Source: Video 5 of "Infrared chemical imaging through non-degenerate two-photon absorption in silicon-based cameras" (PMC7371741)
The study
The authors send mid-infrared (MIR) light through a sample onto an ordinary silicon CCD camera, together with a near-infrared pump beam that bypasses the sample. Two-photon absorption of both beams in the chip gives the MIR image. They test this on polymers, an oil droplet, a bee wing and live worms.

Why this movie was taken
It is probably one of the recordings of live C. elegans, unlabelled, in phosphate-buffered D2O between two CaF2 windows 50 µm apart. This is inferred from file order; the caption says only "Video 5", and the text describes no Video 5. For worms, the MIR is at 3381 nm (2958 cm-1), where protein methyl groups absorb; refraction also affects contrast. Single panel, false orange: brighter means more MIR reaching the camera. The round glow is the beam profile. Worms were imaged at ×2 magnification. Videos used 100 ms exposures at about 5 frames per second; no clock or scale bar is printed.

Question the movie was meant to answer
What can be seen of live worms, and of any movement, under MIR illumination?

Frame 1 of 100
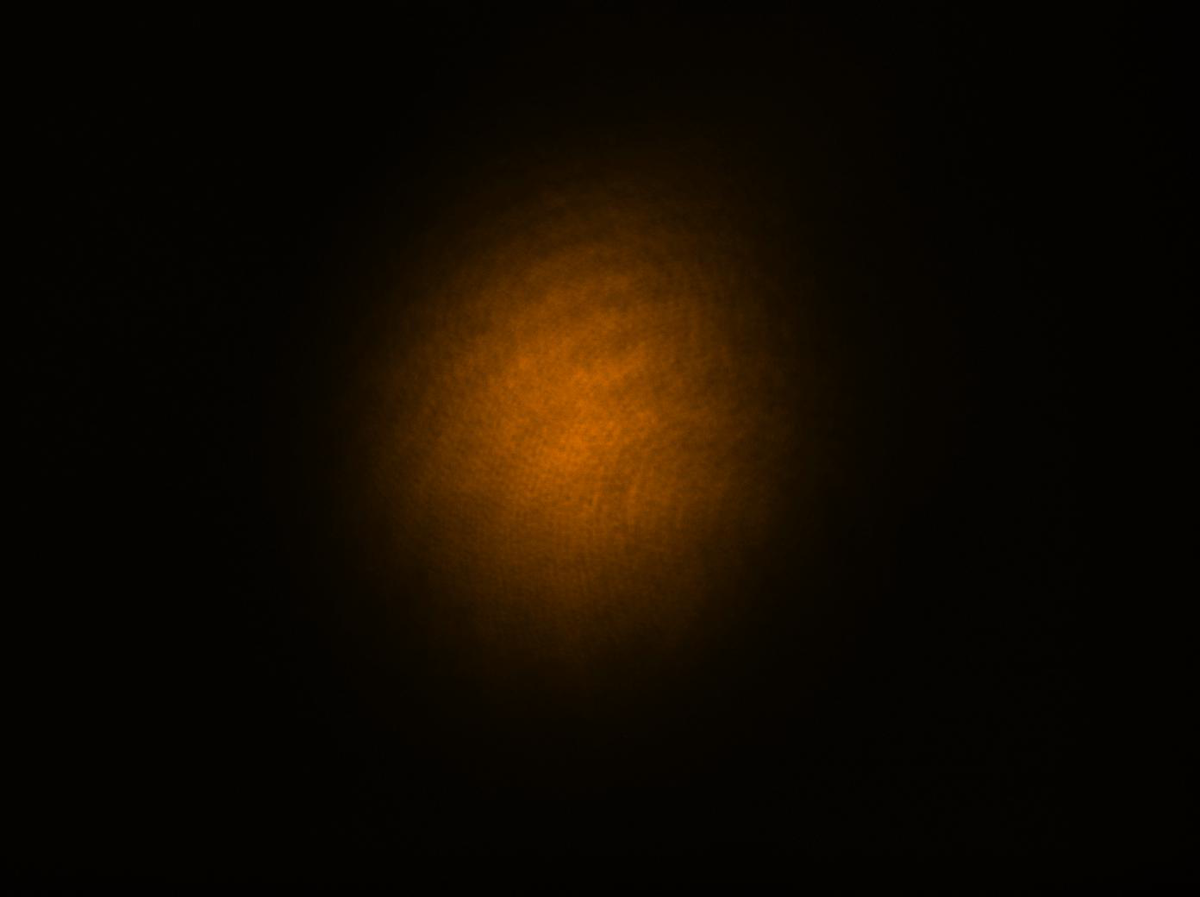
The system is a live worm, *C. elegans* according to the study, held in buffered D2O in a gap of 50 µm. That is about as deep as an adult is thick, so a large worm would be confined and bend mostly in the plane of the windows. The worm is a pressurised tube in a collagen cuticle, with four quadrants of body-wall muscle along its length. In worms generally, cholinergic motor neurons contract muscle on one side while GABAergic neurons relax the other, and alternating the two sides makes the body undulate. In free liquid an adult thrashes at roughly two cycles per second, so about 5 frames per second would sample each cycle only two or three times.

With no label, the contrast should come from methyl C–H bonds absorbing the MIR and from the body edges refracting it. D2O keeps the medium comparatively transparent here.

The worm already lies in the gap, nearly straight, with one end just short of the beam centre and the other lost in the dim margin. It dims the glow by only about 5%, so by eye it is little more than the faint, slightly curved streaks that mark its sides. One frame cannot show movement or viability.

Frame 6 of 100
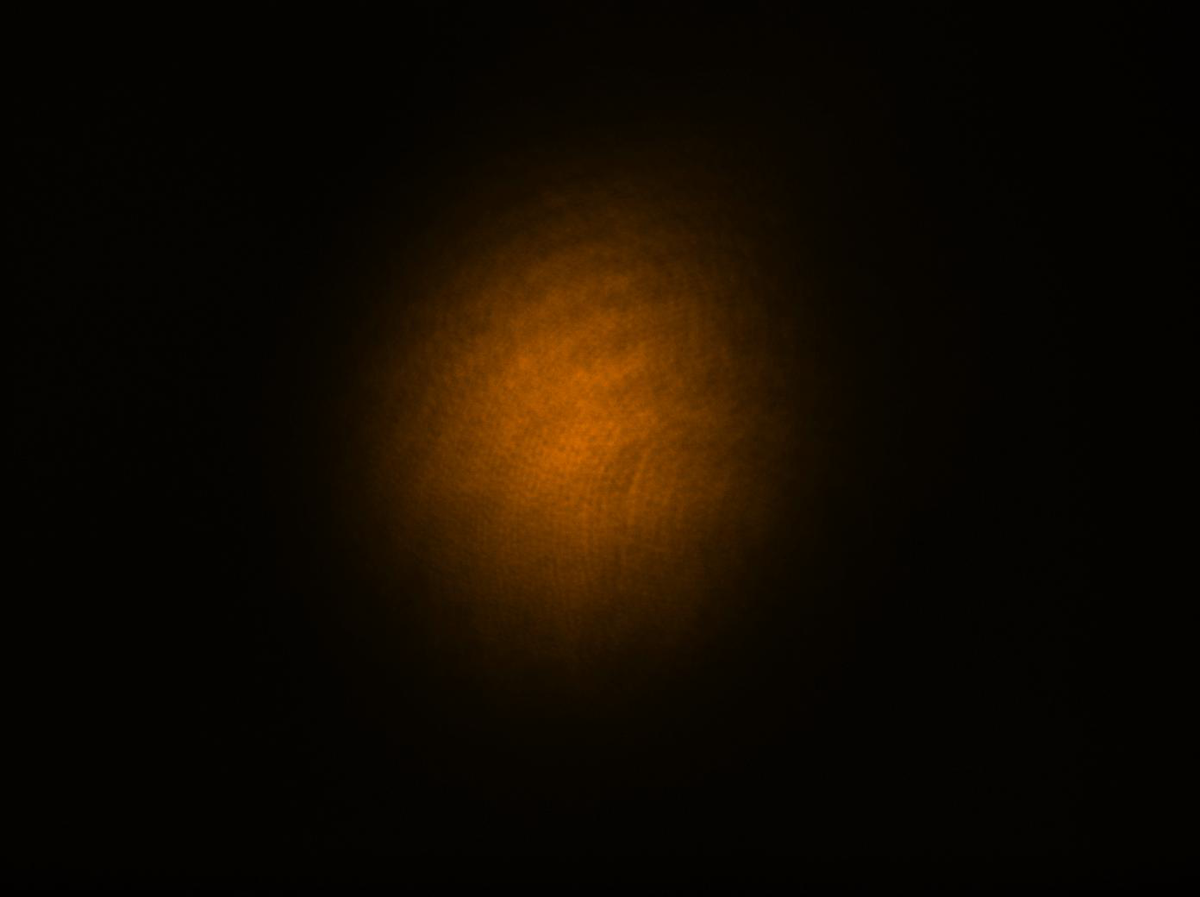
The worm slides farther into the light, one end first, with its body held almost straight. Over about 1 s its leading end advances by roughly a tenth of a body length and tips slightly to one side, while the trailing end is still emerging from the dim margin. The curved streaks that sharpen and lengthen are the sides of this body: light bent at the rounded cuticle gives the bright line, and the body itself gives the darker strip, about 5% below the glow around it.

No bend travels along the part that can be seen, so the worm is not thrashing here. It may be pushed by bends in the hidden rear part or carried by flow, and these frames cannot separate the two. Which end is the head is also unclear, because neither shows a pharynx or a clearly tapering tail.

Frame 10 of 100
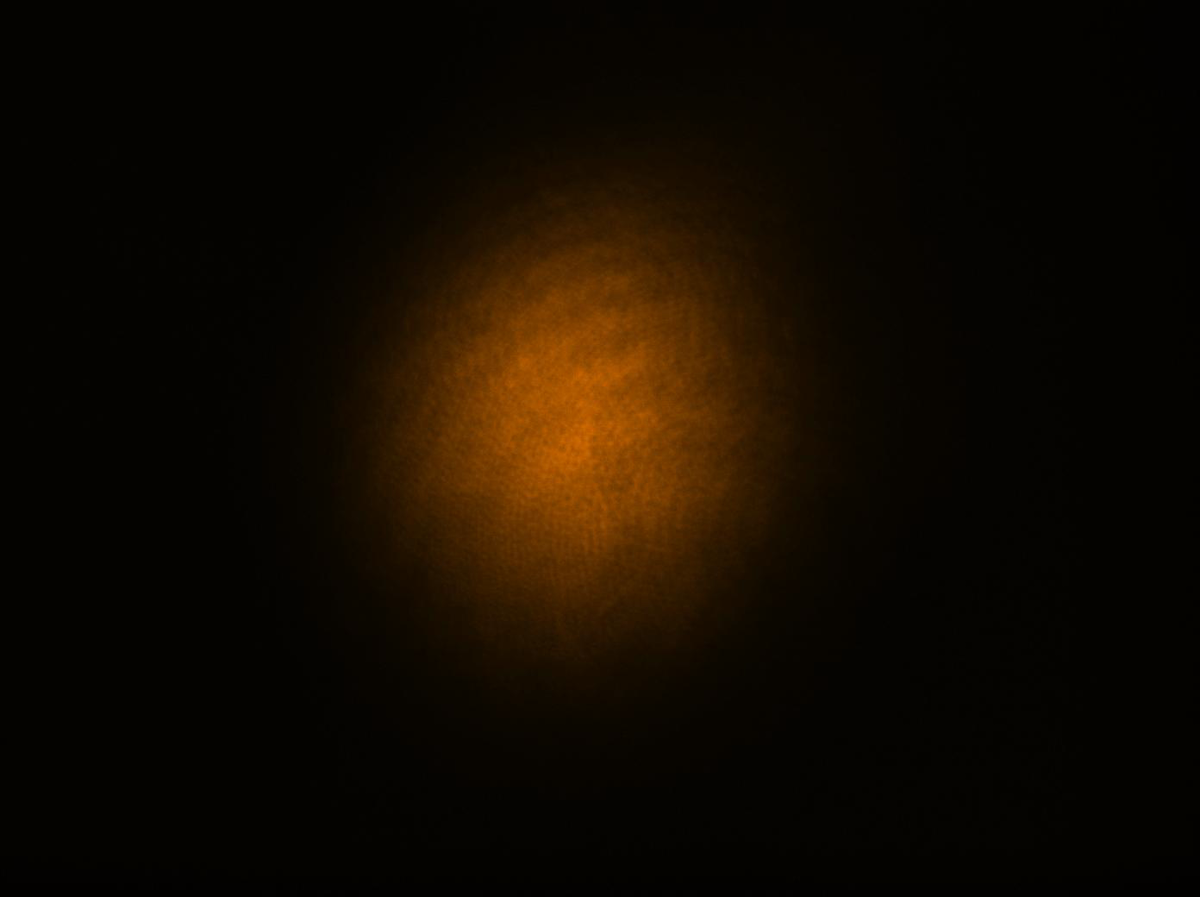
The worm begins to bend, and now nearly its whole length lies in the light, about ten times as long as it is wide. Over about 0.8 s the straight body becomes an S: the rear third curves to one side first, then the middle curves to the other. Muscle has probably shortened on opposite sides in these two regions, since each bend is concave on its own side.

The trailing end is drawn toward the beam centre as the curves form, while the leading end creeps forward only slightly. The long streaks break up because the body edges are no longer straight, so their loss marks a change of posture, not a disappearance. The bends build up on a resting background with nothing else in the gap moving alongside them, which favours active bending over drift.

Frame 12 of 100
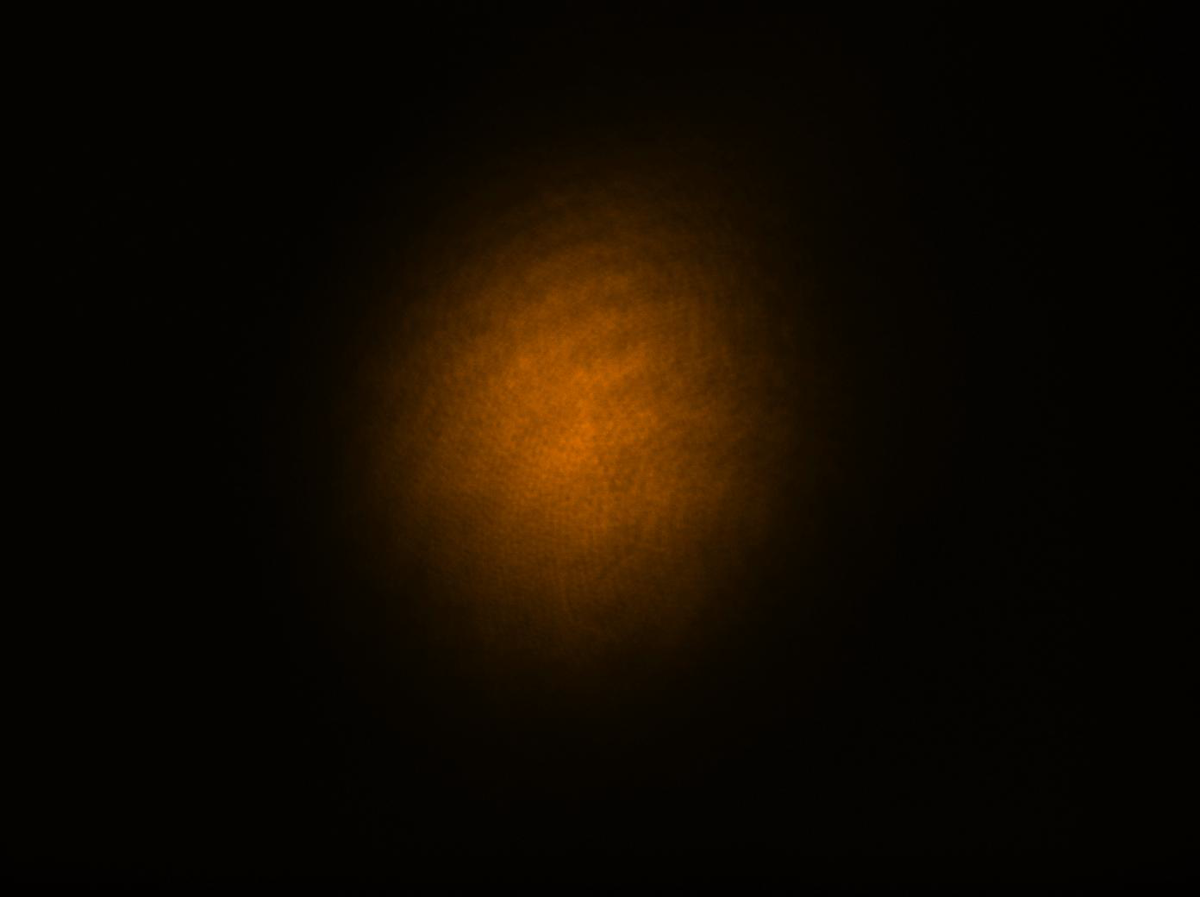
The worm deepens its S-shaped posture, with three alternating curves along one body. Over about 0.4 s the middle bend sharpens, the rear bend tightens, and the trailing tip begins to turn outward past it. Muscle is probably shortening on one side in the middle and on the other side in the rear, the alternation that drives undulation in worms.

The leading end has almost stopped advancing, although the rest of the body keeps moving. The short strokes seen by eye are pieces of the curved sides where the cuticle bends the light most. This change is slow enough to follow from frame to frame, so the camera is not missing fast beats here.

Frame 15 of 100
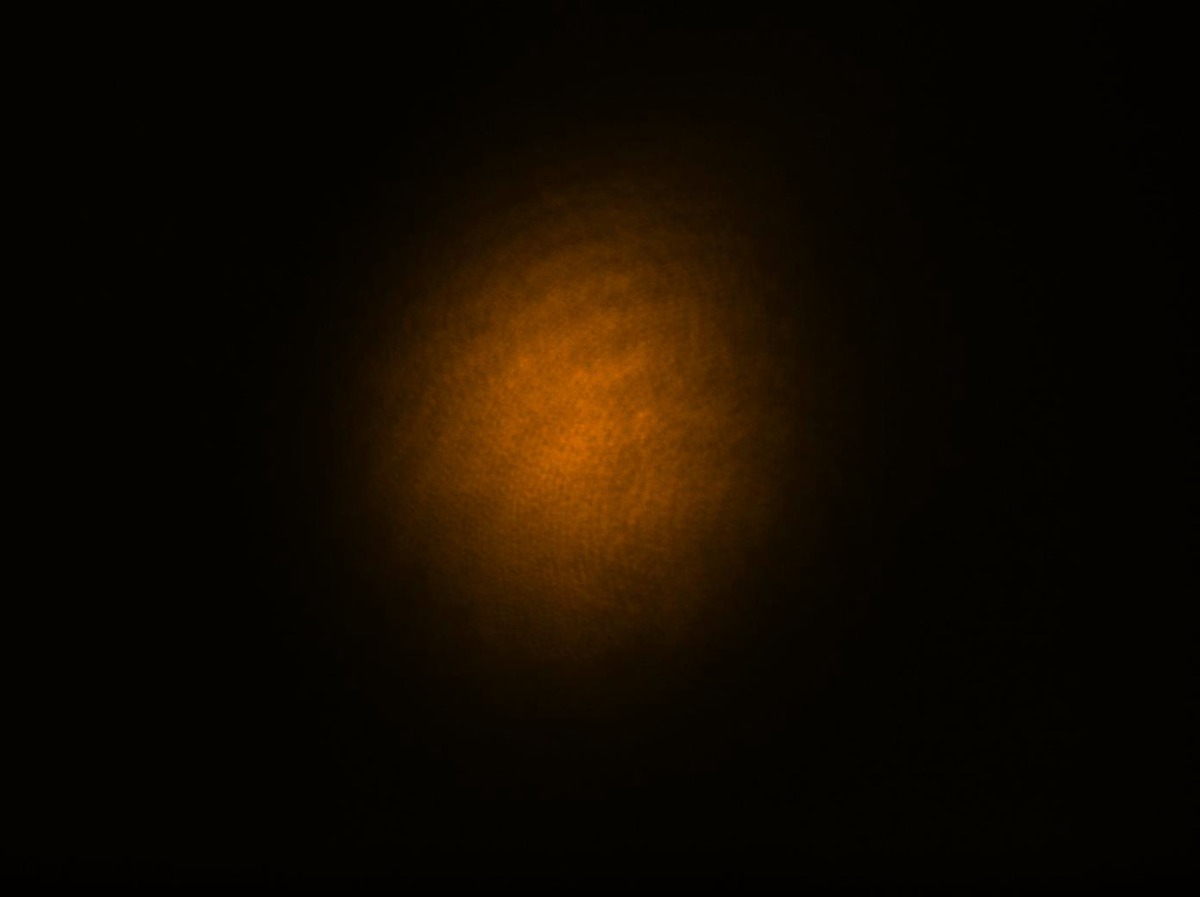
The worm's bends travel along its body toward its leading end. Over about 0.6 s the mid-body bend shifts from near the middle to about a third of the way back from that end, and the opposite bend behind it follows. The leading end swings over to the other side, while the trailing part turns almost crosswise to the rest.

A bend that keeps its shape while it moves along the body is what muscles contracting in sequence produce, and passive flow would not readily do this. The wave runs from the trailing end to the leading end, which should push a worm backward along its own path. The leading end accordingly makes no further headway. In other worms tail-to-head waves accompany reversals [PMC5780044], but with the head unidentified this could equally be forward swimming toward the margin.

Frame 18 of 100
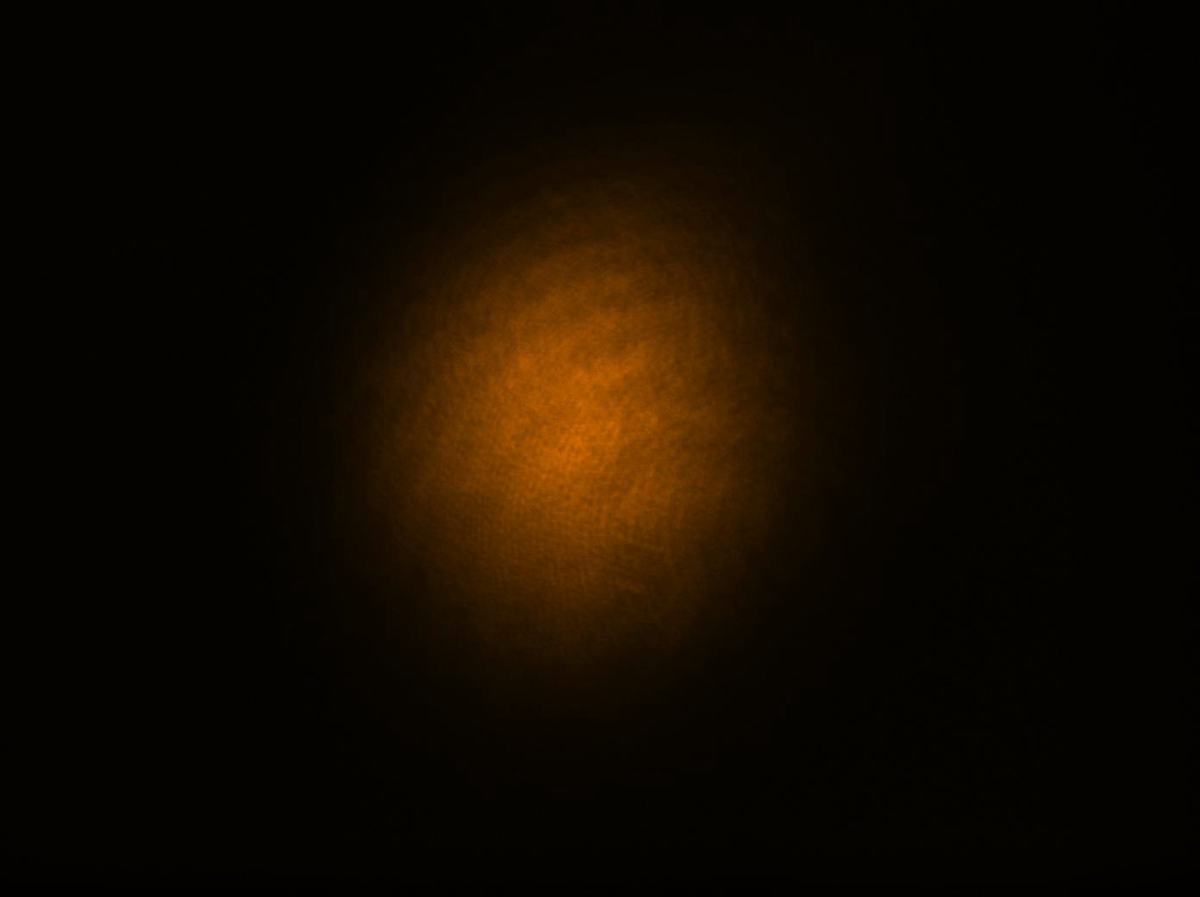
The worm starts a new bend at its trailing end while the earlier ones keep moving forward along the body. Over about 0.6 s the rear bend shifts from about 70% to 60% of the way back, and the tip behind it now curves to the opposite side. Successive bends of alternating sign, starting at one end and passing along, make this a true undulatory wave.

The short oblique bright line in the dim outer part of the beam is light bent at the edge of this crosswise rear segment, with the darker body beside it. The leading end holds its place, so the wave changes the worm's shape more than it moves it.

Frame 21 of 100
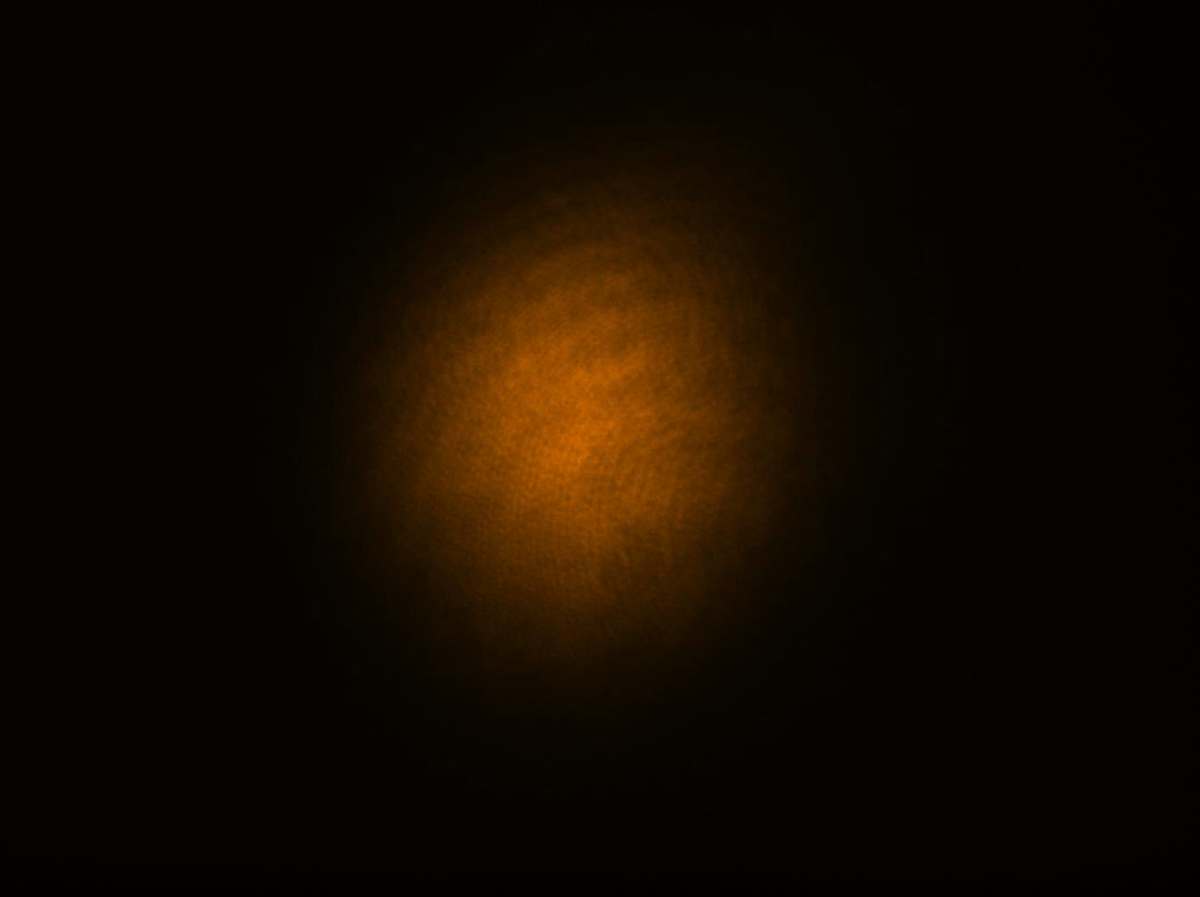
The worm curls its trailing end into a tight hook while its front half arches. Over about 0.6 s the rear tip turns back toward the body, and the opposite bend ahead of it reaches the middle, so the leading end swings well out to the other side. Muscle on the inner side of the hook is probably close to its shortest, as in the deep bends of turning worms.

The bright line that steepens step by step is the light-bending inner edge of this hook, so its turning tracks the curling of the tail or head end. The curl is slow compared with a free swimming beat of about 0.25 s per half cycle, which would suit a worm loaded by the narrow gap. In worms generally, higher mechanical resistance lowers bending frequency [PMC4277086].

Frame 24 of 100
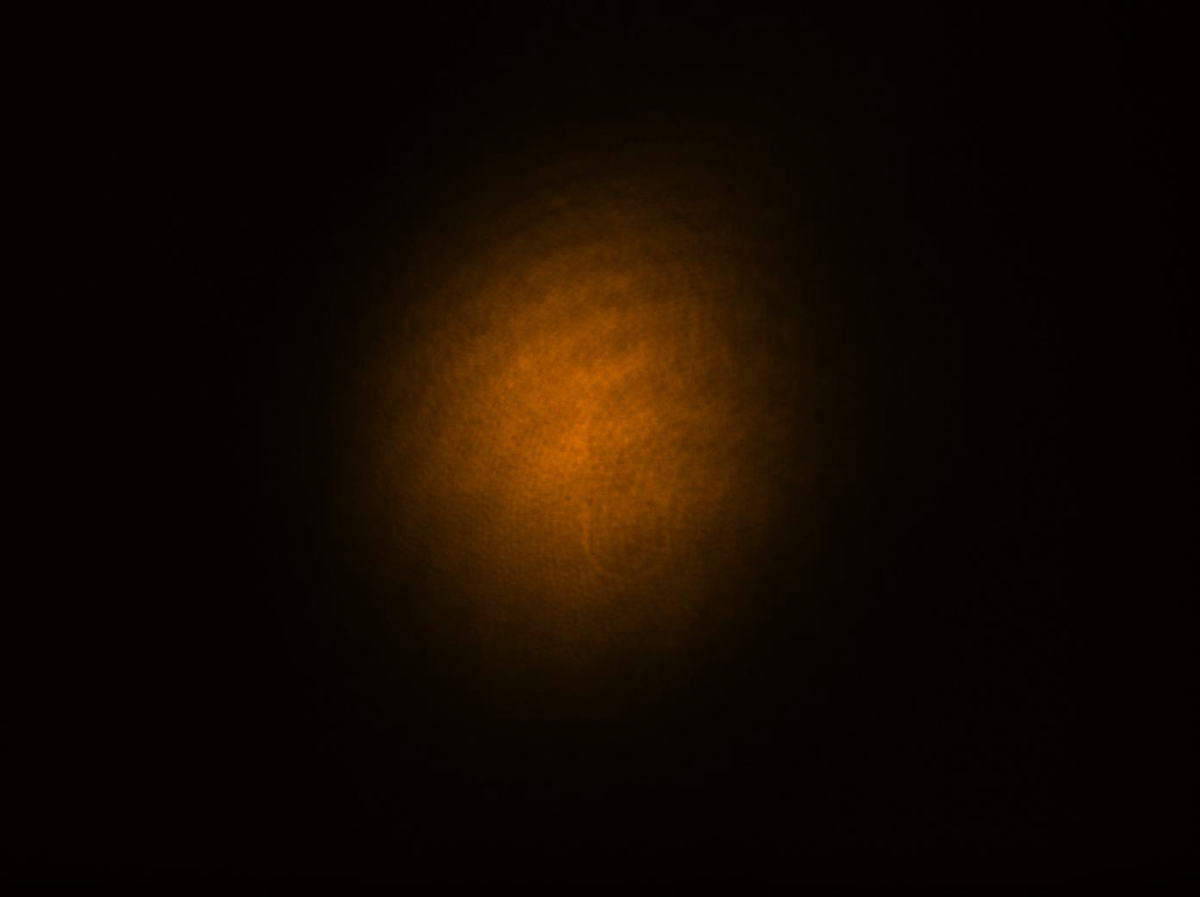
The worm closes its trailing end into a loop, bringing the tip back against its own body. The U-shaped bright outline is the outer edge of this loop, refracting light, and the body inside it is darker than the medium. Over about 0.6 s the loop lengthens toward the leading end, while the front half relaxes from an arch to a straighter, slightly tilted posture.

So the U is neither a blunt body end nor the whole worm, but the rear half folded back on itself by strong one-sided shortening. The fold is as deep as in the omega turns that worms use to change direction, although which end is folding remains unknown. The same bend is moving forward along the body, so the posture is a stage of a wave and not a resting pose.

